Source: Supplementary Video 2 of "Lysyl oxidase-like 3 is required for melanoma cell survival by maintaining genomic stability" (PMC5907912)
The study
The authors raise or lower LOXL3, a member of the lysyl oxidase family, in human melanoma cell lines and melanocytes, and test what it does in these cells.

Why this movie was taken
It is one of three live recordings of cell-cycle progression in A375P melanoma cells. These cells carry a lentivirus expressing a short hairpin RNA against LOXL3 (shL3#1) together with histone H2B-GFP (green, labels chromatin), overlaid on a grey transmitted-light image. Companion movies show control cells (scrambled hairpin, H2B-RFP, red) and a second LOXL3 hairpin. Cells were held at G1/S with 2.5 mM thymidine for 20 h, then released into fresh medium. Single panel, 40x objective, images every 5 min; filming began 4 or 5 h after release (the paper gives both), with analysis up to 48 h. No clock is printed, and many frames in the file are repeats, so the exact time span is unsure. Scale bar 20 µm.

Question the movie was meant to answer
How do cells with reduced LOXL3 behave after release from the G1/S block, and do they enter and complete mitosis?

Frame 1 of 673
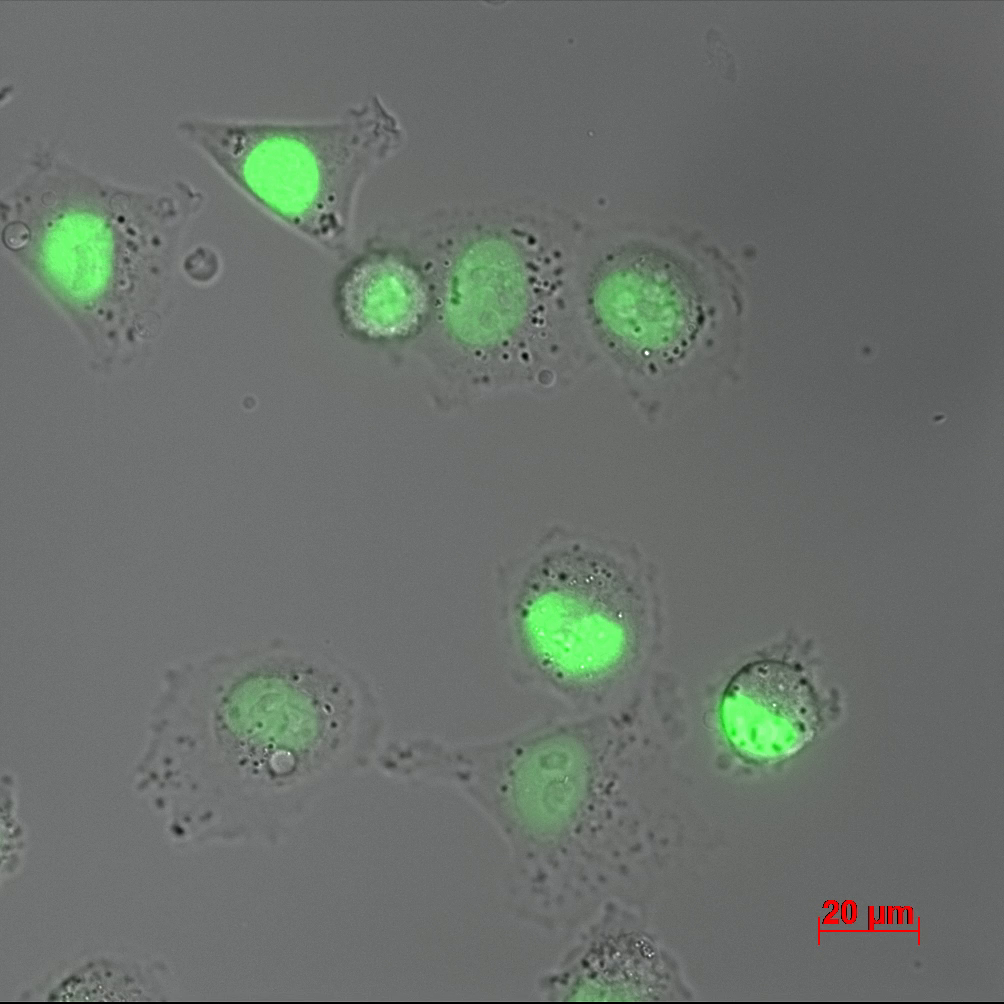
These are A375P melanoma cells, adherent and migratory, in which H2B-GFP is built into nucleosomes and so reports how chromatin is packed. Thymidine overload starves replication of dCTP and holds cells at G1/S or in early S. After washout they should finish S phase, pass through G2, round up, condense and align chromosomes, then separate them and divide. The hairpin lowers LOXL3, a lysyl oxidase family member, and the movie asks whether this sequence still runs to completion.

Now, some hours after release, most cells look like interphase cells, probably in S or G2, though chromatin texture alone cannot separate these. They are spread, with thin lamellae and vesicles around the nucleus, and their H2B-GFP fills smooth-edged oval nuclei; several nuclei show round nucleolus-like areas. The large differences in brightness probably reflect unequal reporter expression rather than DNA content.

Two cells are rounded. The small granular one beside a large flat neighbour has compact, uneven chromatin, while the other, near the lower cells, keeps a bright nucleus pushed to one side. Either could be approaching mitosis, weakly attached or dying; one frame cannot decide. No cell shows a clear metaphase plate or separating anaphase chromosomes, so mitotic entry and completion remain to be tested.

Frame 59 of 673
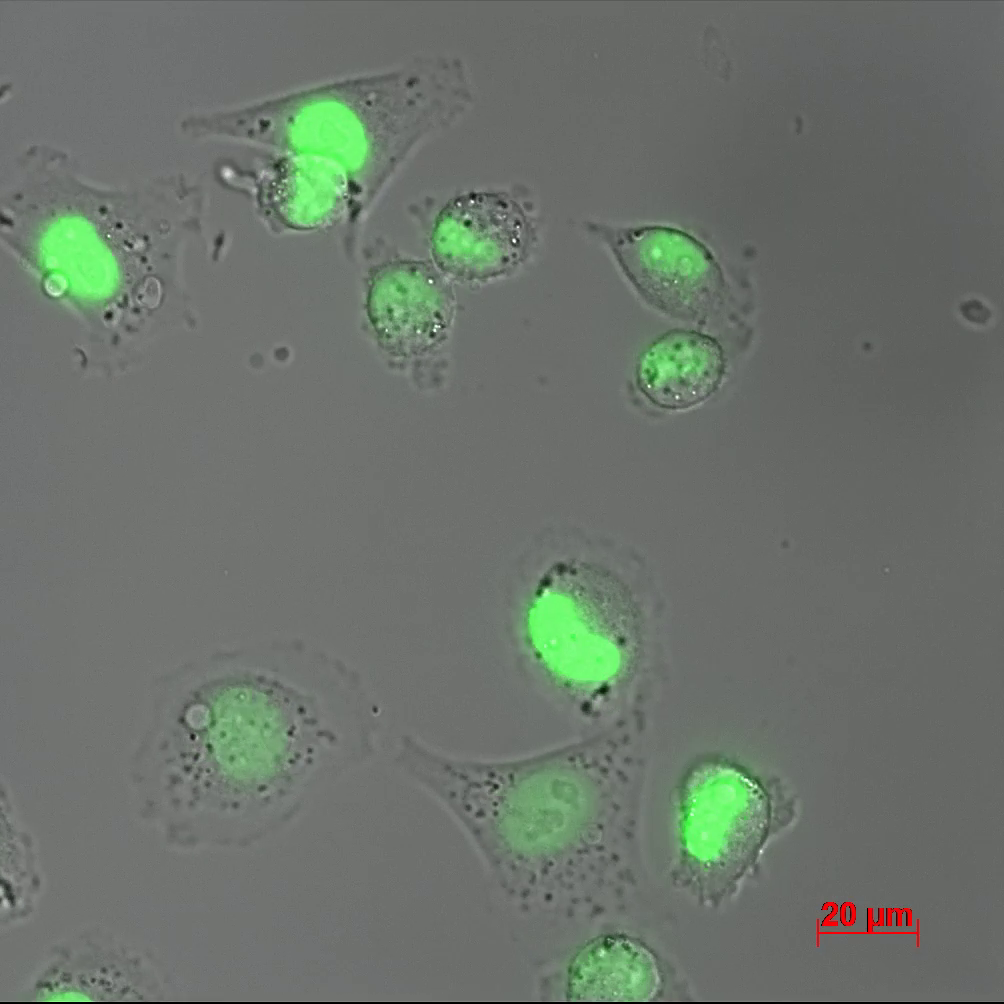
At least two LOXL3-knockdown cells have now entered and completed mitosis, so the hairpin does not stop every cell before division. The rightmost upper cell went first: it drew in its lamella and rounded, its H2B-GFP chromatin condensed into a ragged prometaphase mass, then formed a clean, narrow metaphase plate and separated into two compact bars. Its large flat neighbour followed almost at once, with a plate and then two bars. Each cell spent only two or three successive exposures between condensed chromatin and separation, so the spindle checkpoint was satisfied quickly. Both sets of chromatin separated into roughly equal masses with no obvious bridge or laggard. The H2B-GFP then spread out again into broader, still patchy nuclei, which fits Cdk1 inactivation and nuclear reassembly in early G1. One older daughter is already elongating and re-adhering.

The other cells kept interphase nuclei. The lower round cell spread and then contracted again without condensing its chromatin, so its rounding was probably weak adhesion or motility. The small granular cell stays round and undivided with an irregular surface, now touching the bright polygonal cell; it may be stressed, but death is not established.

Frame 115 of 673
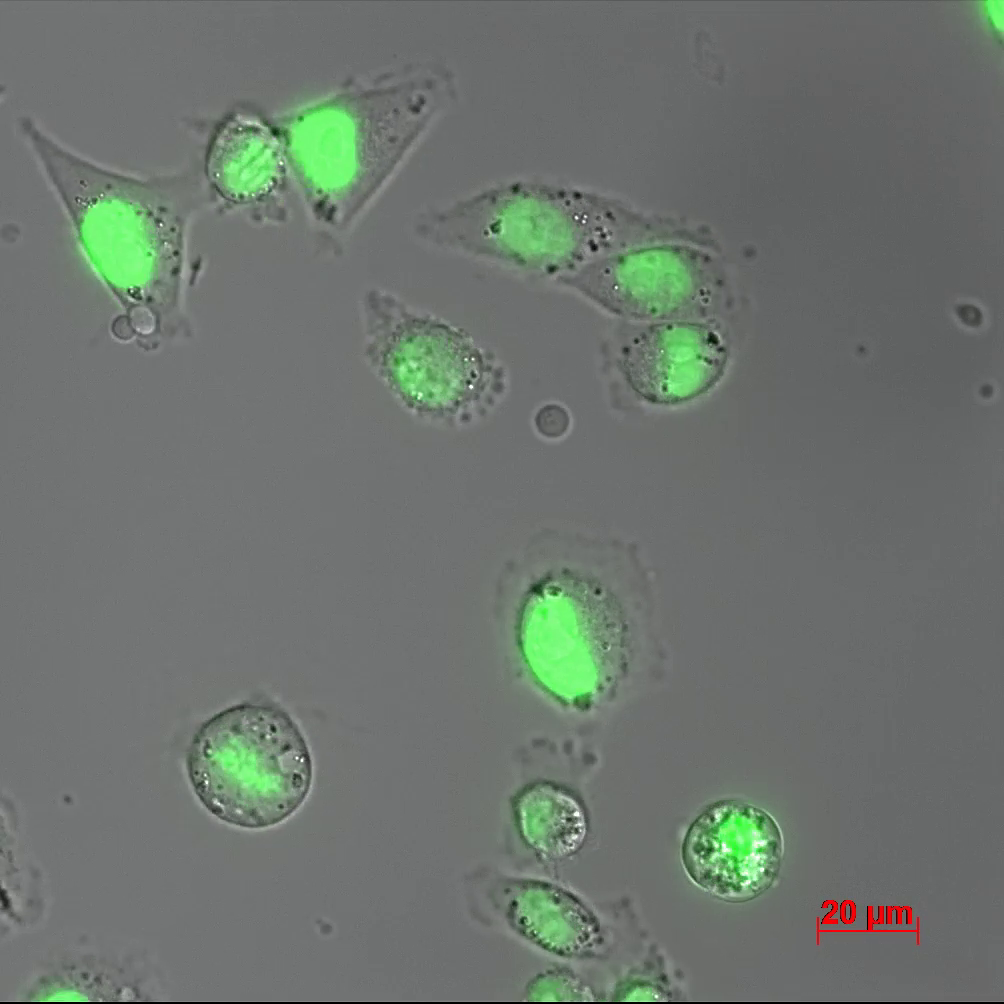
LOXL3-knockdown cells now take two different paths, division or death. The polygonal lower cell retracted, rounded and gathered its H2B-GFP chromatin into a metaphase plate. It held that plate for about 13 successive exposures, during which the plate tilted and turned, then divided into two daughters that are now re-attaching. The first two cells here needed two or three exposures, and ten divisions followed in the control movie needed two to four, so this hold is unusually long. It probably reflects spindle-checkpoint signalling delaying anaphase, although no checkpoint protein is imaged. The large flat lower-left cell has just rounded around a ragged chromatin plate, probably late prometaphase or early metaphase. A cell at the bottom edge gathered its chromatin into a plate, partly out of view, and split in about four exposures.

The bright neighbour on the right instead blebbed violently, its chromatin compacting and breaking up, and ended as a round, granular remnant. This looks like apoptosis, with no metaphase plate seen first, so its earlier contraction, which I put down to weak adhesion or motility, may have been early stress.

Most of the earlier daughters have spread, with interphase nuclei. The small granular cell persists undivided with creased chromatin, so it is not clearly dying.

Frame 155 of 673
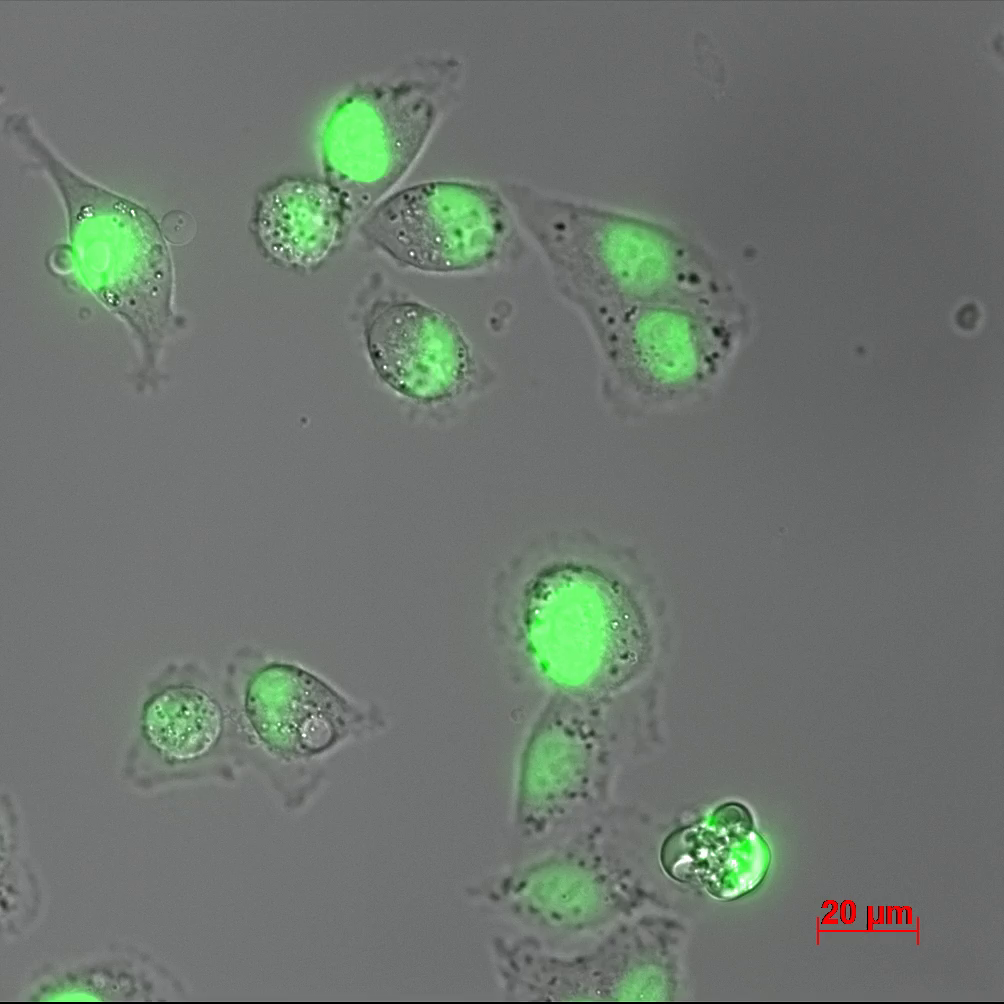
The large lower-left cell has completed mitosis, so its ragged chromatin was a spindle still aligning rather than a failed one. The cell stayed round, with its H2B-GFP plate becoming narrower and turning, for about 11 successive exposures, several times longer than the divisions in the control movie. The chromatin then parted into two ragged masses inside the still round cell, early anaphase, and by the next exposure two cells were pulling apart. This long wait and fast exit fit a spindle checkpoint that held APC/C until the last kinetochores attached. During cytokinesis both halves bulged and distorted strongly, one throwing out a chromatin-free lobe with a large vacuole, as when cortical tension is uneven.

The daughters are re-adhering as their chromatin decondenses. The daughter with the vacuole already has an elongated, unevenly shaped nucleus, so a small segregation or nuclear-assembly error is possible.

The polygonal cell's daughters have spread with interphase nuclei. The dying cell has swollen into large clear blebs around a granular core, with H2B-GFP massed to one side, probably late apoptosis progressing to membrane failure.

One upper daughter blebbed strongly but recovered, so blebbing alone does not predict death here. The brightest cells and the small granular cell remain undivided; whether they are delayed or arrested is unclear.

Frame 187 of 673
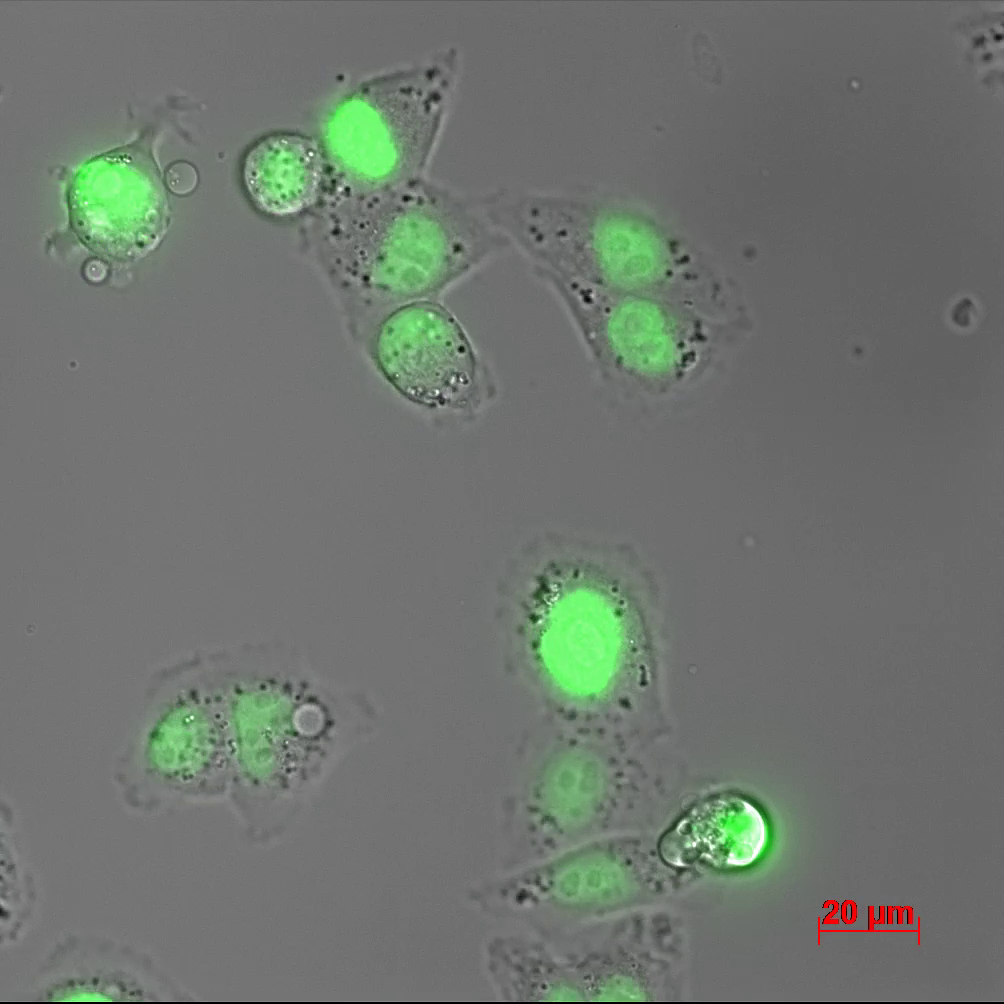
No LOXL3-knockdown cell enters mitosis in this interval; the cells that already divided are instead settling into interphase. Both lower-left daughters have flattened side by side. Their H2B-GFP now fills smoother nuclei with darker, nucleolus-like areas, as expected when rRNA transcription resumes in G1. One nucleus is a plain oval, but the daughter with the vacuole rebuilds an elongated, indented, two-lobed nucleus. Because this shape takes form as the chromatin decondenses, uneven chromatin separation or uneven nuclear-envelope assembly after the long plate hold is a plausible cause, though the nearby vacuole could also press on it. One upper daughter has also spread thinly, but its sister pushes out a ruffled lamella and then loses it, staying compact, so re-adhesion differs even between sisters.

The bright cell at far left contracts, spreads and contracts again without forming a metaphase plate. This is probably actomyosin contraction against weak adhesions rather than mitotic rounding, although its saturated H2B-GFP could hide early condensation. The small granular cell slides along its bright neighbour, still round and undivided; its changing shape shows it is alive, but not whether its cycle is arrested.

The dying cell's clear blebs have shrunk or merged, while its H2B-GFP stays massed in a cap. Any final membrane rupture is therefore not yet evident.

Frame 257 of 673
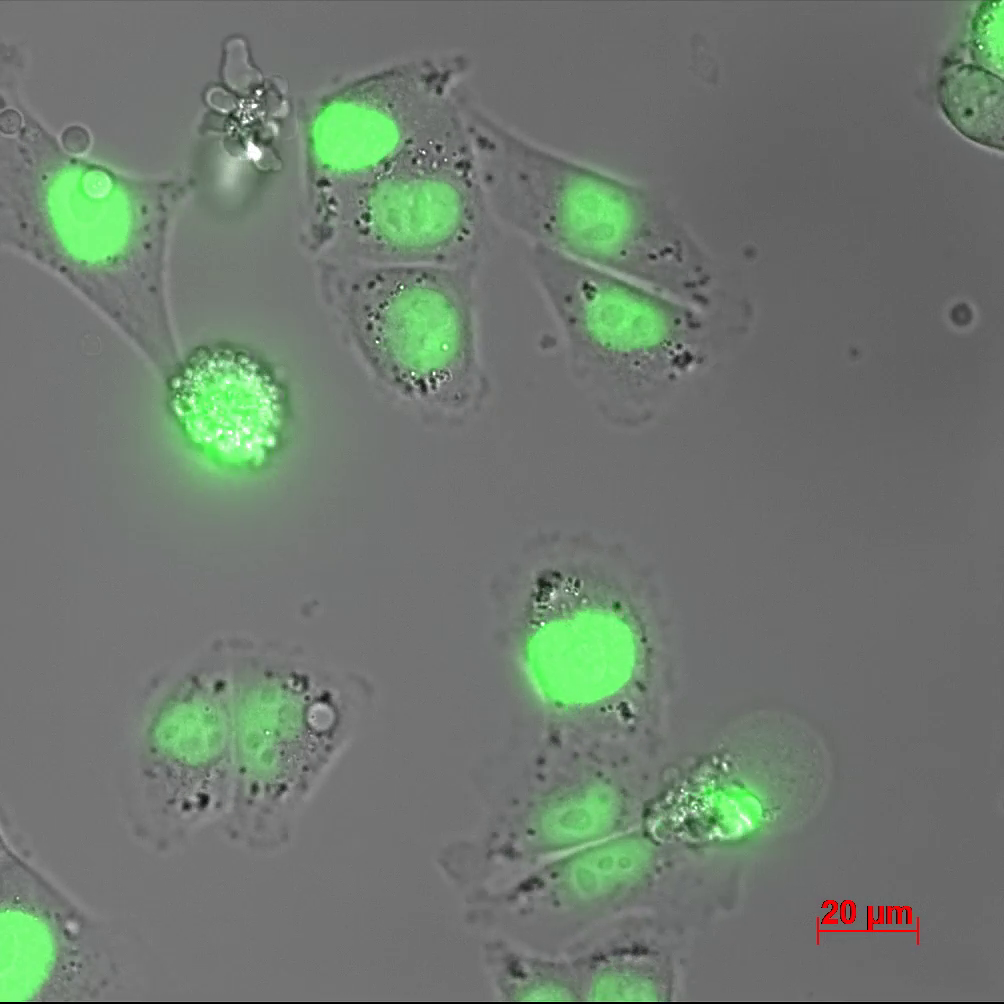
LOXL3-knockdown cells again show no mitosis here, while death advances. The small granular cell slid off its bright neighbour and then died: within a few exposures it contracted, threw out large blebs, compacted and broke up its chromatin, and pushed most of the H2B-GFP out into one bleb. That sequence fits apoptosis, and no spindle plate or division came first. The granular blebbed body left behind is its corpse; it looks poor in H2B-GFP only because the chromatin-filled bleb has swung out of focus.

The dying lower cell abruptly inflated a large clear balloon around its collapsed core. Faint H2B-GFP filled the balloon and then faded, while most stayed in a dense clump. This fits secondary necrosis: uncleared apoptotic cells lose osmotic control, and a failing membrane probably leaks released histone or GFP fragments. A larger, densely blebbed, H2B-GFP-bright cell drifted in from the right edge, crossed the field and came to rest near the far-left cell, so its history and any mitotic attempt are unknown.

The far-left cell flattened and extended a long process with its nucleus intact, supporting motility rather than mitotic rounding. The compact upper daughter has finally spread like its sister, so its re-adhesion was delayed, not blocked. The resident bright cells remain undivided.

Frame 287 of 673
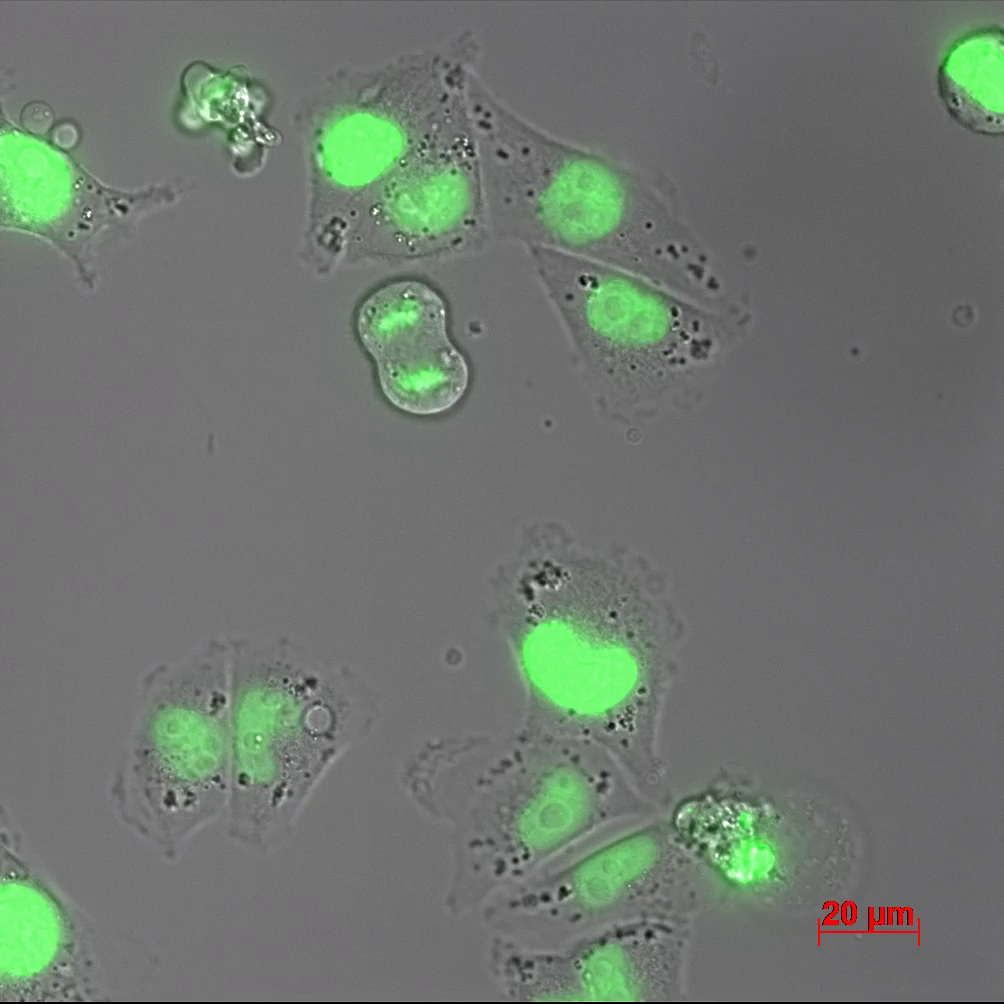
A LOXL3-knockdown cell has entered mitosis and separated its chromatin for the second time in its lineage: it is the lower daughter of the large flat upper cell. These cells can therefore complete a first mitosis, pass through a whole new cycle and divide again. About 100 exposures separate the two anaphases, close to the 95 or so between successive divisions of a control lineage, so this knockdown cell shows no obvious interphase delay. Taken every 5 min, that would be only about 8 h, too short for a usual human cell cycle, so the file probably does not keep every exposure.

The cell was spread in interphase, drew in from its sister late in the interval, then rounded, formed a plate and moved its H2B-GFP into two parallel, condensed bars within two or three exposures. A waist between them fits an actomyosin ring ingressing in late anaphase or early telophase. No bridge or laggard is obvious, but abscission has not been seen. The quick passage contrasts with the two long plate holds earlier.

The blebbed bright cell drifted away, as expected of a floating cell. The small granular cell's corpse shifts between large clear blebs and H2B-GFP-rich ones, still holding its compacted chromatin. The far-left cell abruptly retracted its long process, as motile cells do. The central bright cell's nucleus became indented, without visible division.

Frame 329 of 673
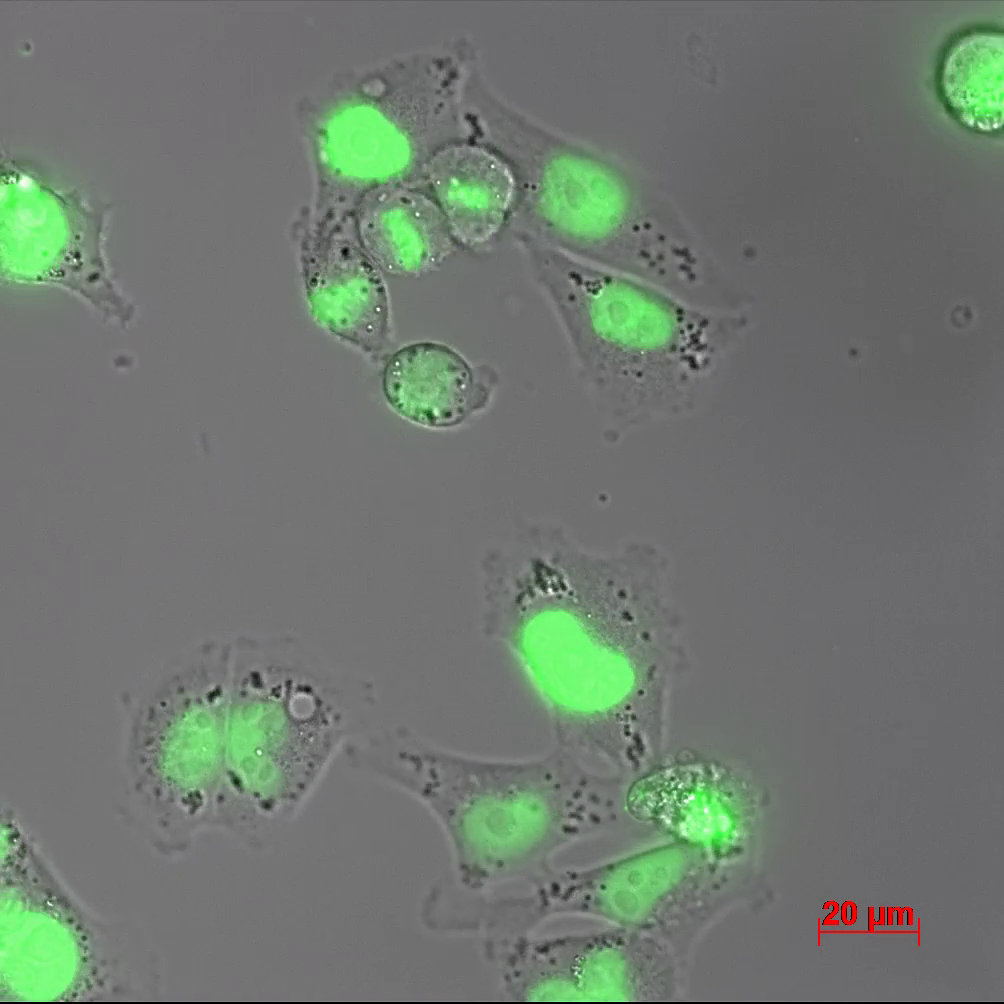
The second daughter of the large flat upper cell has now gone through mitosis too, about 15 exposures after its sister. Sister cells often keep similar cycle lengths because they inherit similar levels of cycle regulators. This one rounded beside its bright neighbour, gathered ragged H2B-GFP chromatin into a clean metaphase plate, then separated it into two bars in a cell already pinched at the waist, and split into two cells with compact chromatin. From ragged chromatin to separation took about five exposures, slightly longer than in control cells but far shorter than the two long holds seen earlier, so LOXL3 knockdown does not impose a uniform metaphase delay. No bridge or laggard is obvious in late anaphase, although a small error could be missed.

The earlier pair has finished furrowing, and its chromatin is decondensing. One daughter is elongating and re-adhering, while the other remains round; abscission is unresolved.

The dying lower cell gradually lost its clear balloon, leaving a granular body with blurred H2B-GFP, which fits membrane rupture. The small granular cell's corpse vanished, probably by detaching. The bright resident cells stay undivided in interphase.

